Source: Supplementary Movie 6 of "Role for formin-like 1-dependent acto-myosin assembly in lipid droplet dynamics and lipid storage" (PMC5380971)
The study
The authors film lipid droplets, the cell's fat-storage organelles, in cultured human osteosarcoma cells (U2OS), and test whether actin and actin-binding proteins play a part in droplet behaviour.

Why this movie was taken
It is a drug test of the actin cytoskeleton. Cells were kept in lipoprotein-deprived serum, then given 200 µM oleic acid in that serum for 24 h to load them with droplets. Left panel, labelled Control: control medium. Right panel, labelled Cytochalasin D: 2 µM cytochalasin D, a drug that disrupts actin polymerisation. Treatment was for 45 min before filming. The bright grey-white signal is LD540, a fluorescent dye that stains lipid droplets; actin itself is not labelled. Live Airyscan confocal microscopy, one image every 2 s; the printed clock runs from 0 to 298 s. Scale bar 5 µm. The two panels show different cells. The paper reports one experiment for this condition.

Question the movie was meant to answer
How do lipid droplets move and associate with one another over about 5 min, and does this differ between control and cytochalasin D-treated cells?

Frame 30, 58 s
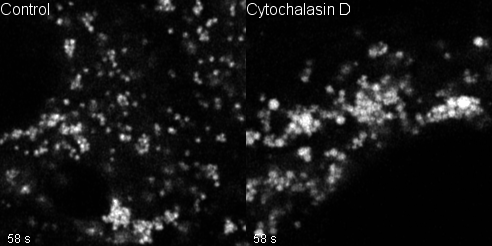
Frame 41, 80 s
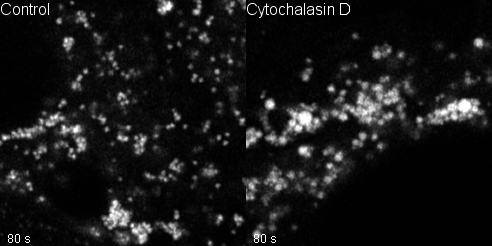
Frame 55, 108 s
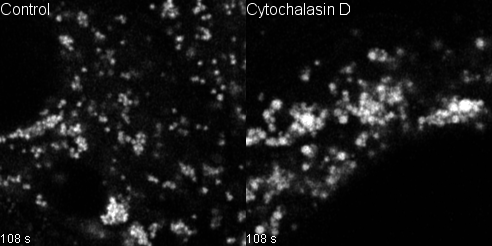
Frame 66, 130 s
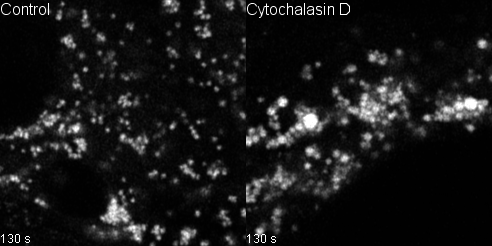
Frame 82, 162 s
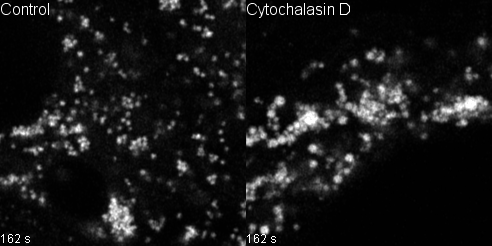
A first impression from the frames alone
A large round lipid body emerges inside a packed cluster and stays: fusion, lipid transfer, or rise into focus. The cluster looks like many small resolvable droplets at 0-34 s. Its centre is brighter at 42-50 s, less distinct at 68 s, rounder at 76-80 s, and by 126-152 s is a smooth, sharply bright body about 1 µm wide that stays to 298 s. The part of the cluster on the side of the body away from the strand also looks dimmer and less populated afterwards. Known background: merging two droplets widens them only by about a quarter, so a body this size needs the oil of roughly ten or more ordinary droplets. Inference: a focus change is the simplest reading, helped by the flicker before it settles and the similar body in the right cluster from the start. Gradual lipid transfer or several fusions among droplets held together without actin would be new here and has not been excluded.

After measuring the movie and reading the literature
A large fat droplet probably drifts into focus
In one drug-treated cell, a large fat droplet that seems to form inside a cluster appears, fades and reappears before settling, which fits an already-formed droplet moving through the focal plane better than small droplets merging.

What cannot be tested comes first: the film is one focal plane with clipped bright pixels, so depth and total lipid were not measured. The conclusion is an inference about 1 body in 1 cytochalasin D cell.

A large smooth lipid body, about 1.16 µm wide against 0.43 µm for isolated droplets in the same cell, does come to dominate the left cluster and stays to the end. It does not simply build up. A bright round core is present at frames 5-7, before the stated onset, and gives way to grainy texture at 9-14. It is clear at 36-43, weakens at 44-48, returns, and settles at frame 64. Packed droplets elsewhere almost never mimic this: 0.3% of 720 positions in the neighbouring cluster and 0 of 90 in the control reach the disc fit of frames 5-7, none of them with that brightness, and none reaches the fit of 36-43. Fusion should not undo itself; the paper's one filmed example is a single 2 s step that holds.

A modelled 1.1 µm droplet under small ones, moved 0.2-0.5 µm in depth, reproduces the range of disc fit, brightness and clipped pixels. A modelled growing droplet instead gives a steady rise in clipped pixels, although its disc fit is high at every size, so that fit cannot by itself tell growth from refocusing. The reversals carry the argument.

Several results go against it or do not help. The trend over the first 64 frames is upward. Droplets on the upper side fall from 4.1 to 0.8 and return only to 1.7, so the first reader was right about a lasting depletion there; the all-round recovery from 5 to 8 comes from the other sides. Losing 2-3 visible droplets is far short of the nominal 19 needed, but droplets out of plane are uncounted. The right-hand large body, panel sharpness and other regions show no shared focus change, so the motion would have to be local. Strand-side brightening beside upper-side dimming fits a local tilt, but does not prove it.

No second emergence was found: 3 large bodies in the blebbistatin movie are there from frame 1, and neither control panel has one. The paper does not describe this event, but plots more droplets of this size after cytochalasin D under another loading protocol. The nearest paper opened, PMC3009727, found that most apparent fusions were viewing effects, and saw none under cytochalasin D in adipocytes.

I keep rise into focus as most likely (88%), lipid transfer or repeated fusion as unlikely but open (about 8% together), and interest low.

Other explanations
Gradual lipid transfer: about 5%. For: upward trend, lasting loss of about 2-3 upper-side droplets, and a published untagged-Cidec rate of 17.6 µm3/h that could move about 0.6 µm3 in 2 min against about 0.8 µm3. Against: it gives no reversals (modelled clipped pixels rise steadily 1, 15, 49, 86, 122) and needs nominally about 19 ordinary droplets.
Several fusions during filming: about 3%. For: same droplet loss. Against: fusion does not reverse; the paper's example is one step; far too few in-plane droplets disappear. Droplets out of plane cannot be counted.
Small droplets passing over a body already in plane: about 2%; explains grain but not widening from about 11-13 to 15.6 px.
Whole-field focus drift: about 1%; right-hand body and sharpness do not follow (that body is clipped, which weakens the test).
Display clipping or rescaling alone: about 1%; panel mean stays 24-26.

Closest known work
Nearest: PMC3009727 (opened by passages). Same: apparent droplet fusion shown to be a viewing effect (69.9% of apparent fusions were separate droplets plane by plane), and no fusion in 3T3-L1 adipocytes within 30 min of cytochalasin D. Differs: other cells; there collapsed stacks joined separate droplets, here one plane hides a large one. Nothing of biological substance is left as new.
PMC5380971 (source): larger droplets after cytochalasin D, one-step fusion; not this event.
PMC9989828 (opened by passages): Cidec-driven transfer from small to large droplets within minutes, measured in 3D as one-way volume change.
PMC12692553 (abstract opening only): protein-free coalescence.

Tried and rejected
My earlier claim that the neighbours come back was too broad: split by side, the upper side stays depleted (4.1 to 1.7) and the all-round return comes from the strand and right sides. It no longer counts as evidence against consumption there.
Summed signal as a conservation test: 0.91-1.08 of its mean, undecidable because of clipping.
Shared focus oscillation: block correlations average 0.02, extremes +/-0.38 in 58 blocks; right-hand body 0.19. No support for common focus change, and no positive control for this test.
Panel sharpness: no step at the event.
Disc template as a size measure: rejected, since modelled growth fits 0.87-0.96 at all sizes.
Scan for other emerging bodies: finds the known bodies, no second emergence; its fixed cut-off loses Movie 5 bodies as they dim.

